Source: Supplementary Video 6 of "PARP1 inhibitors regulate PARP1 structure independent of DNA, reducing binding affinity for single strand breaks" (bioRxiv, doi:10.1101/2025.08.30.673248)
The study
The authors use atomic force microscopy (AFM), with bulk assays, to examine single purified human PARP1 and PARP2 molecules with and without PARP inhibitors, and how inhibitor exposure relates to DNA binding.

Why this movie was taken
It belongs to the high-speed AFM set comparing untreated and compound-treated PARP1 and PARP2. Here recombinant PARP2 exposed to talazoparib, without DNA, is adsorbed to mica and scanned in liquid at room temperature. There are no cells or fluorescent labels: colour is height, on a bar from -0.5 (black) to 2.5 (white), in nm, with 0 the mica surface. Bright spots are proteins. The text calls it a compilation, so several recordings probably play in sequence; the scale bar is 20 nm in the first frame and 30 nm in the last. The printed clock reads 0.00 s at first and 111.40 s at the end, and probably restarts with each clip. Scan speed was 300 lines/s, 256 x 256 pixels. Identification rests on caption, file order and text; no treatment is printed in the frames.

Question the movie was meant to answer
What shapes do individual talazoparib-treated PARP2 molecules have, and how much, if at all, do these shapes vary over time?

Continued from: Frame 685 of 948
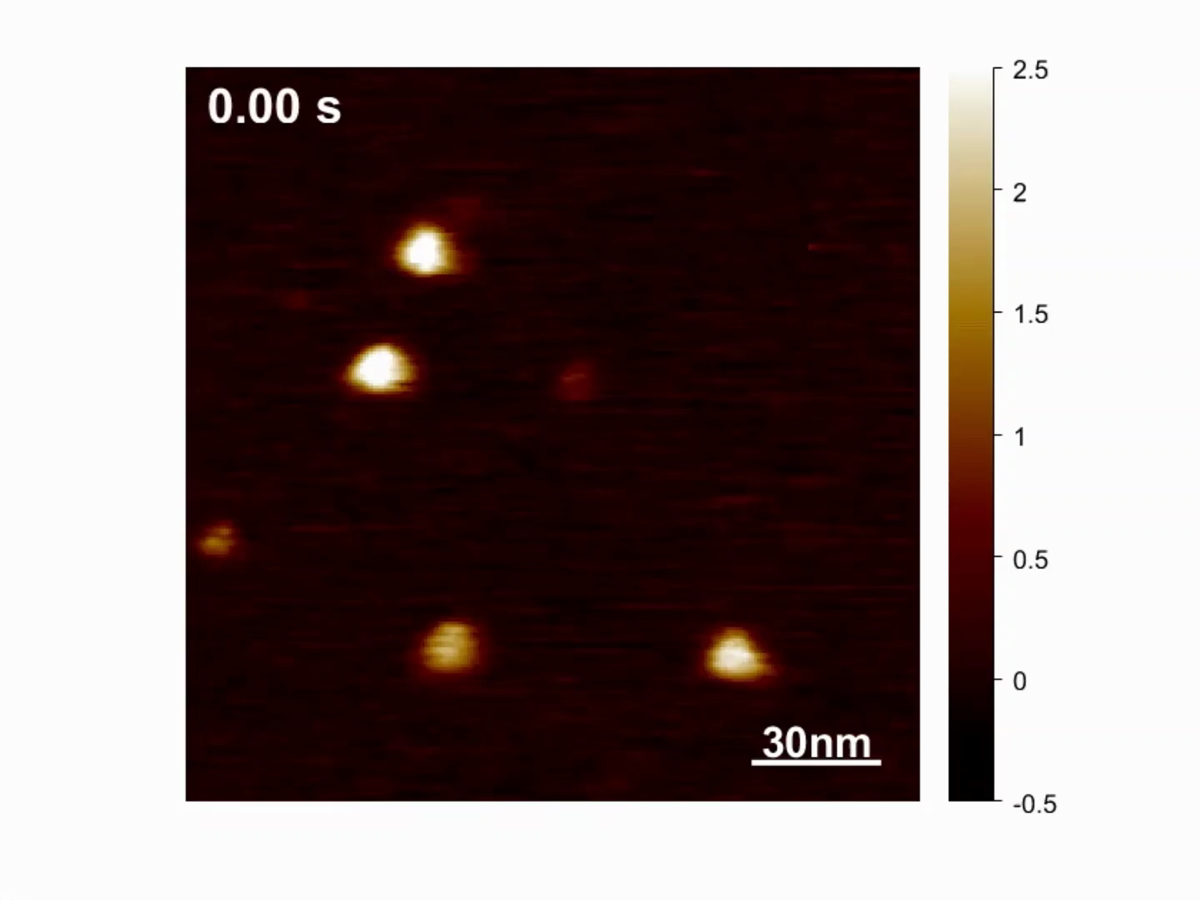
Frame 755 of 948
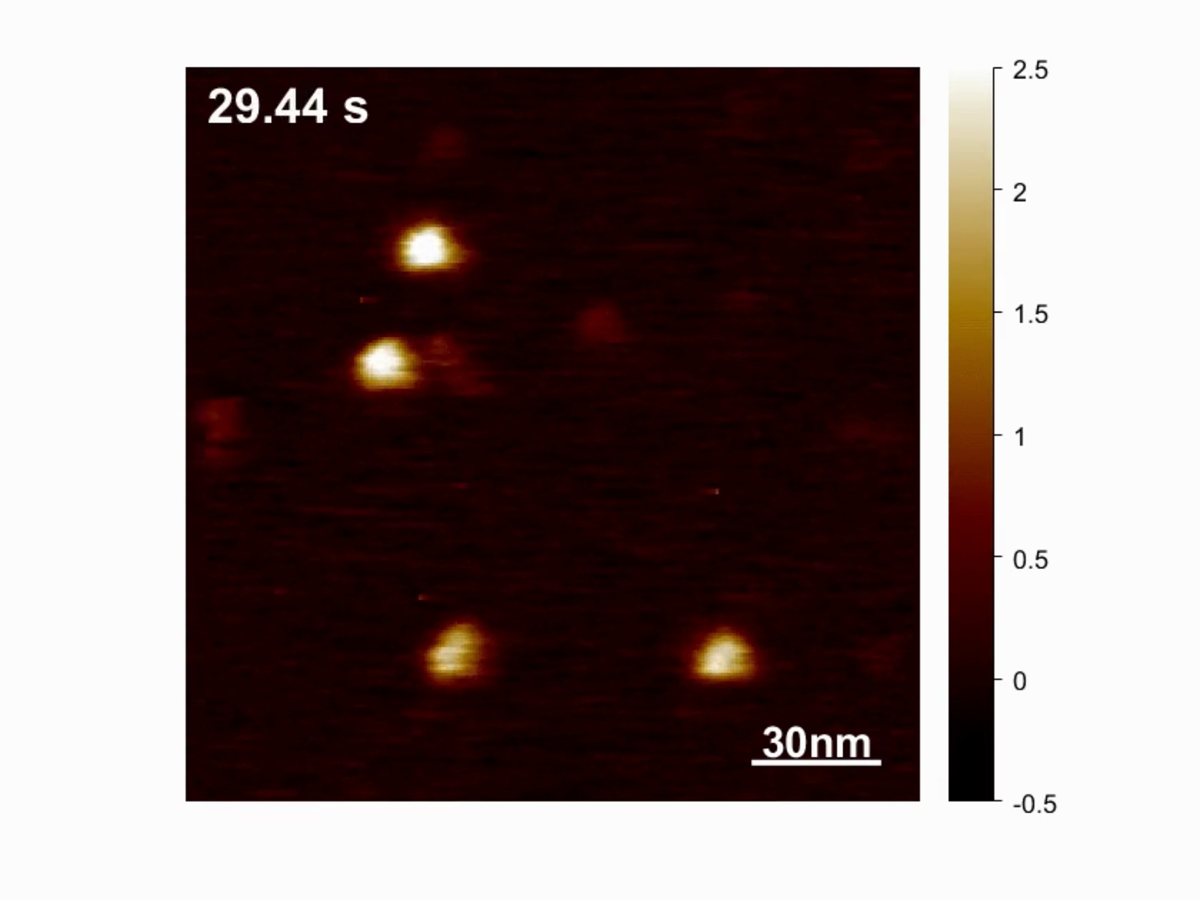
The four taller PARP2 molecules stay compact and separate for 29 s, while the low material around them moves. No main body opens into lobes, repeating the first clip. The lower-right molecule appears about 3 nm nearer its neighbour from the second scan onward and then stays put. The lower-middle molecule and the left-edge feature shift the opposite way at the same moment, so the scanner settling at the start of the recording explains this better than a slide or a domain opening. The lower-middle molecule sometimes leans, with a summit slightly above 2 nm, a change too small to call a conformational switch.

The middle patch wanders about 13 nm, mostly between 18 and 21 s. The left-edge feature holds until about 23 s, then creeps away, dropping in height as it goes; by 29 s it is a broader, lower patch about 25 nm from its start, probably the same material loosening from the mica. The faint patch beside the uppermost molecule drifts to about 26 nm from its centre, while another has appeared beside the second molecule. Loosely bound fragments or contaminants, perhaps pushed by the tip, fit best; a flexible PARP2 tail is less likely, though an unresolved tether cannot be excluded.

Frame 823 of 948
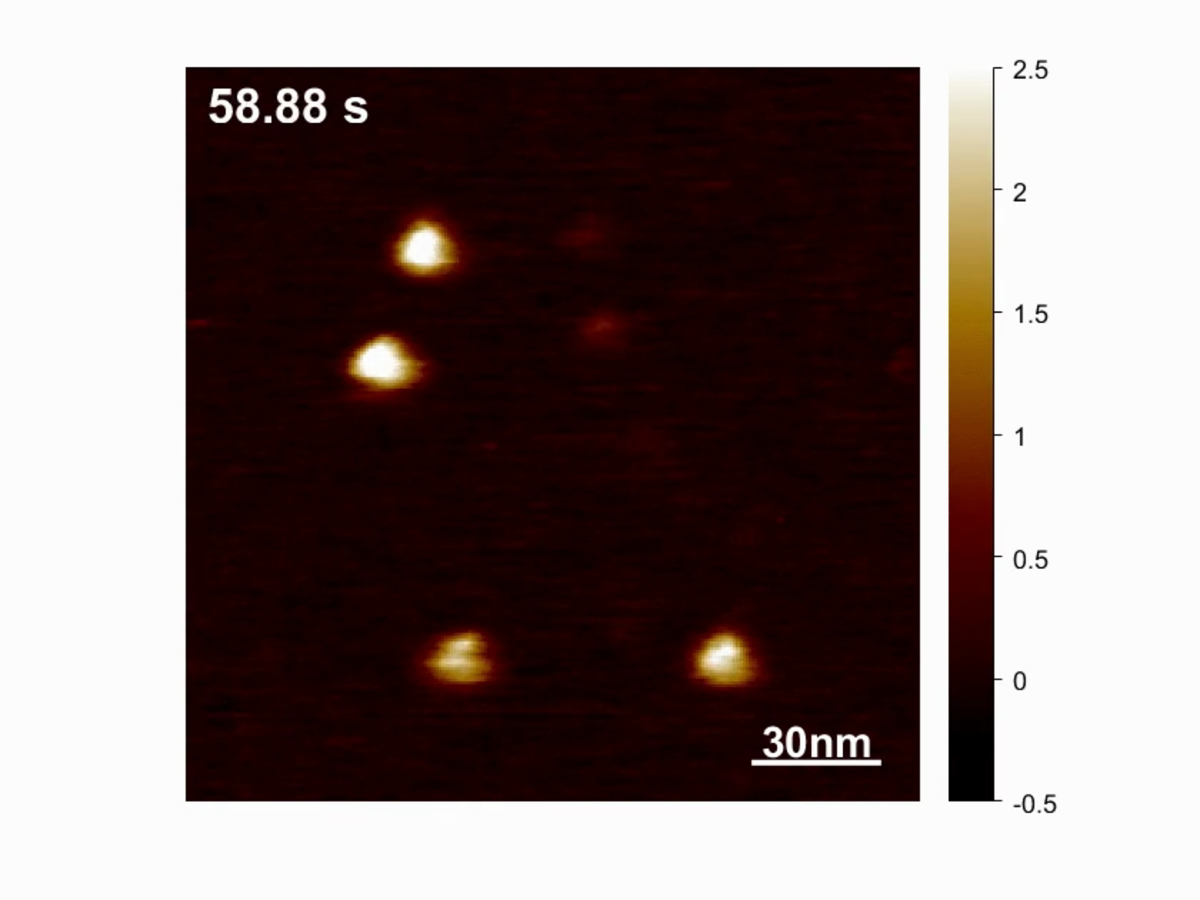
The four talazoparib-treated PARP2 molecules hold their positions as compact bodies for another 29 s, while the low material around them keeps moving. The patch beside the second molecule stays there to about 34 s, moves to between the upper two molecules by 36–38 s and is then lost. A different patch is present at the same time near the uppermost molecule, about 20 nm from its centre from 36 to about 50 s, and jumps to nearly 40 nm away by 54 s. Two patches seen together cannot be one wandering object. Each parts from the molecule it sat beside, which weakens the idea of a flexible PARP2 tail and favours loose fragments or contaminants, diffusing or pushed by the tip. The left-edge patch is gone by 31 s, whereas the middle one now stays put, so attachment to mica varies.

All four molecules look lower at about 51 s and recover together, which points to tip force. The second molecule's saturated summit broadens again only from about 55 s, part of that recovery. The lower-middle molecule fluctuates around 2 nm and ends with a notch. Because that notch runs along the scan lines in a single scan, it may be a tracking error and is not yet evidence of separating domains.

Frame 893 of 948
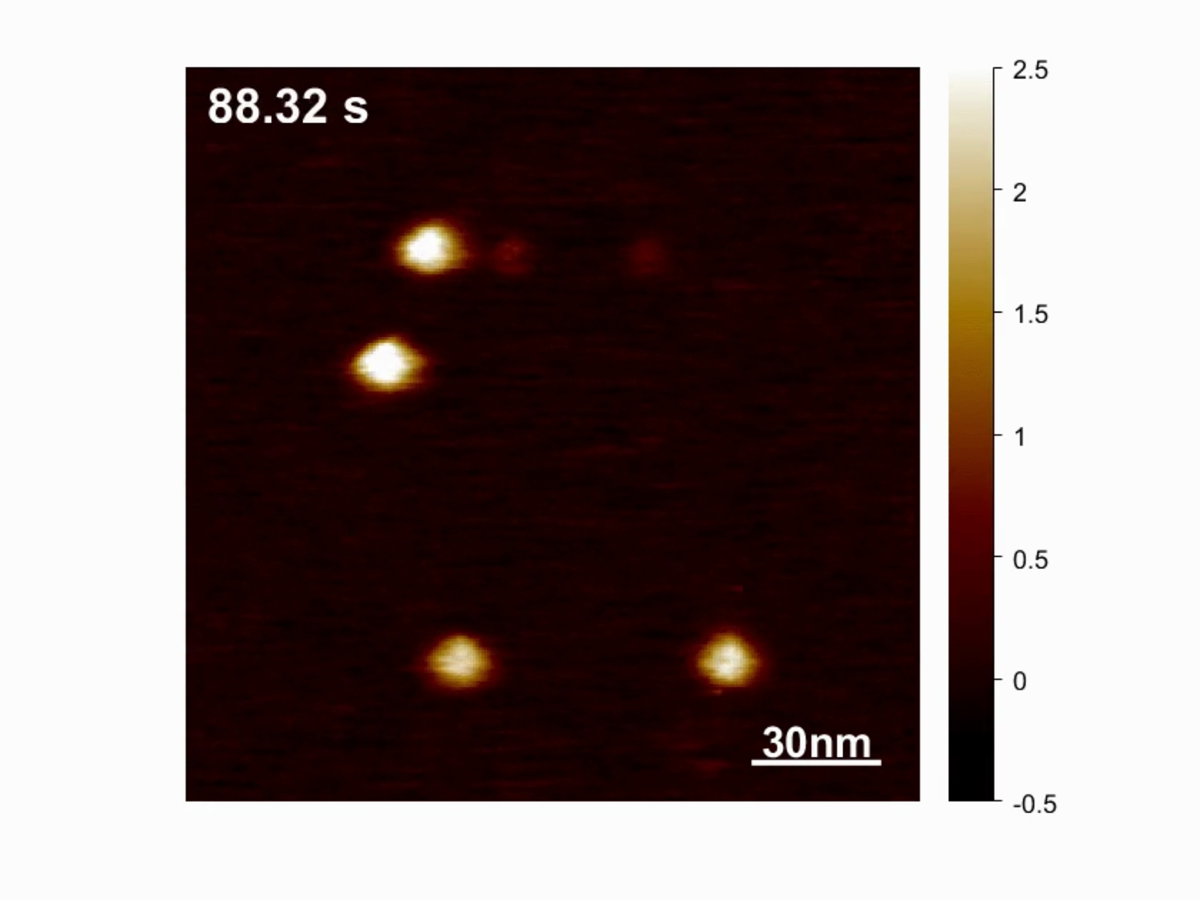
The uppermost PARP2 molecule carries a low side lobe for about 20 s, the first lasting change in outline in this clip, while all four main bodies stay anchored. The lobe is present in most scans from 61 to 82 s, standing about 0.5–0.9 nm high at 12 nm from the molecule's centre, where its other sides lie below 0.1 nm. It swings around the body by roughly 60°, is gone at 83 s, and from 84 s a separate patch about 0.5 nm high lies 17–18 nm from the centre. A mobile part of PARP2, such as its N-terminal tail or a loosened domain, would look like this at first. The main body keeps its usual size once the lobe has gone and the patch looks detached, so a fragment that stuck for a while remains more likely.

Similar faint material appears near the lower-middle molecule at about 77–84 s and vanishes. That molecule's notch is gone by 64 s; its outline slants at 69–72 s and is round again by 88 s, favouring a tracking error or slight rocking over separating domains. All four molecules sink together in one scan at 70 s, a tip effect.

The middle patch moves about 8 nm toward another patch at 64 s; from 67 s one patch remains there, about 52 nm from the uppermost molecule.

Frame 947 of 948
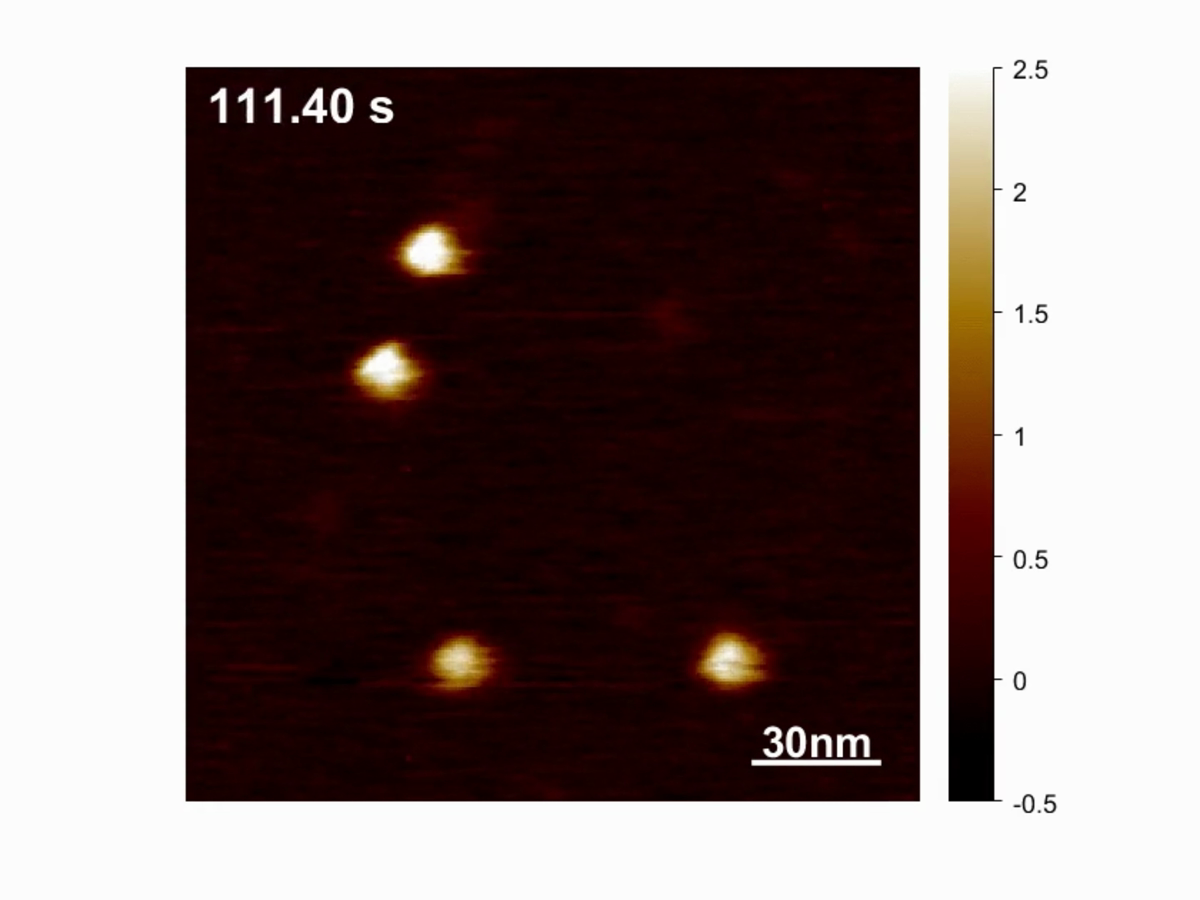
The four talazoparib-treated PARP2 molecules end this clip as compact, separate bodies held on the mica, with none opening into lasting lobes. The uppermost molecule's summit sinks to roughly 2.3–2.45 nm between 99 and 104 s and then recovers. The other three mostly keep their usual heights over those scans, so tip force alone does not explain it. Slight rocking, compression or a small internal movement of that one molecule is more plausible, and its outline stays rounded throughout.

The loose material stays mobile. The patch beside the uppermost molecule keeps its place to 95 s. At 96 s at least two flank the molecule; one then stays 23–28 nm away until 105 s, smears during the next scan, and by 107 s lies about 34 nm from the molecule's centre with no visible connection, while fainter material remains beside the molecule. A fully stretched N-terminal tail of 89 disordered residues (PMC13061835), roughly 30 nm long, would barely reach there, so the tether I kept open now looks less likely than fragments or contaminants, although individual patches cannot be tracked with certainty.

Seven molecules across two clips therefore keep compact main bodies for 93–111 s, apart from one transient side lobe. Outlines vary by about a nanometre and most summits by a few tenths. Mica contact may contribute, and attributing the compactness to talazoparib requires the untreated PARP2 recordings.

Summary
PARP2 senses DNA breaks. From other work, its WGR domain grips broken DNA, which loosens the helical domain and lets the ART fold use NAD+ to build poly(ADP-ribose). Talazoparib occupies the NAD+ pocket. Without DNA here, the movie can show only the protein's resting shape and motion on mica.

The file holds three clips, each with a card naming PARP2 and talazoparib. In 6A, before the frames annotated here, four molecules were followed for 119 s. At about 69 s one was swept about 40 nm along the scan lines. It then showed a smaller, low lobe up to about 18 nm from its main body, which drew in until the molecule was compact again by about 108 s. A second, undisturbed molecule put out a side lobe at about 82–87 s and lost it again.

In 6B, three molecules stayed compact for about 93 s. At 55.04 s one jumped 45–50 nm along the scan lines to a neighbour, probably moved by the tip, and stayed there. In 6C, four molecules stayed separate for 111.40 s; one carried a low side lobe at 61–82 s, after which a separate patch lay nearby. Outlines otherwise varied by about a nanometre and most summits by a few tenths, often in several molecules at once, as a change in tip force would produce.

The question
The movie answers this largely. Talazoparib-treated PARP2 molecules are mostly compact, rounded single bodies that vary little (frames 403–623 and 685–947). They are not rigid in every case: two of four in 6A became lobed for seconds to tens of seconds and closed again (frames 227–313). The jump at frame 533 moved a whole molecule; the two-lobed body that followed was a pair.

In the companion untreated PARP2 clips most molecules are compact too. Mean circularity was about 0.87 with and without talazoparib, with somewhat more scan-to-scan variation untreated, much of it from one clip. Compactness is therefore not specific to talazoparib here. In solution, DNA-free PARP2 behaves as two domains on a flexible linker (PMC5052650), so mica may damp some motion.

The limits are eleven treated molecules, mica contact, a tip-broadened outline that may differ between clips, about 0.1 s to scan each molecule, and saturation above 2.5 nm. Subtle helical-domain loosening or faster motion would be missed.

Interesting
First, the swept molecule in 6A looked two-lobed, then recompacted. This might be WGR and catalytic regions pulled apart by the tip and coming back together, but I have moderate confidence at best, since a bound fragment could look similar. Repeating it at controlled tip force, and with WGR- or tail-deleted PARP2, would test it.

Second, in 6B the relocated molecule stayed beside its neighbour for about 38 s, and the pair grew taller while the isolated molecule did not. This might reflect a weak PARP2–PARP2 contact, but I have low confidence, since reorientation on mica could do the same. Deliberately pushing molecules together, varying salt, and crosslinking or ultracentrifugation in solution would test it.

Third, mobile low material repeatedly appeared beside intact molecules in 6C. Its presence is clear; fragments or contaminants seem likelier than the N-terminal tail, especially once a patch lay about 34 nm away. Protein-free buffer with talazoparib, repurified protein and tail-deleted PARP2 would discriminate between them.

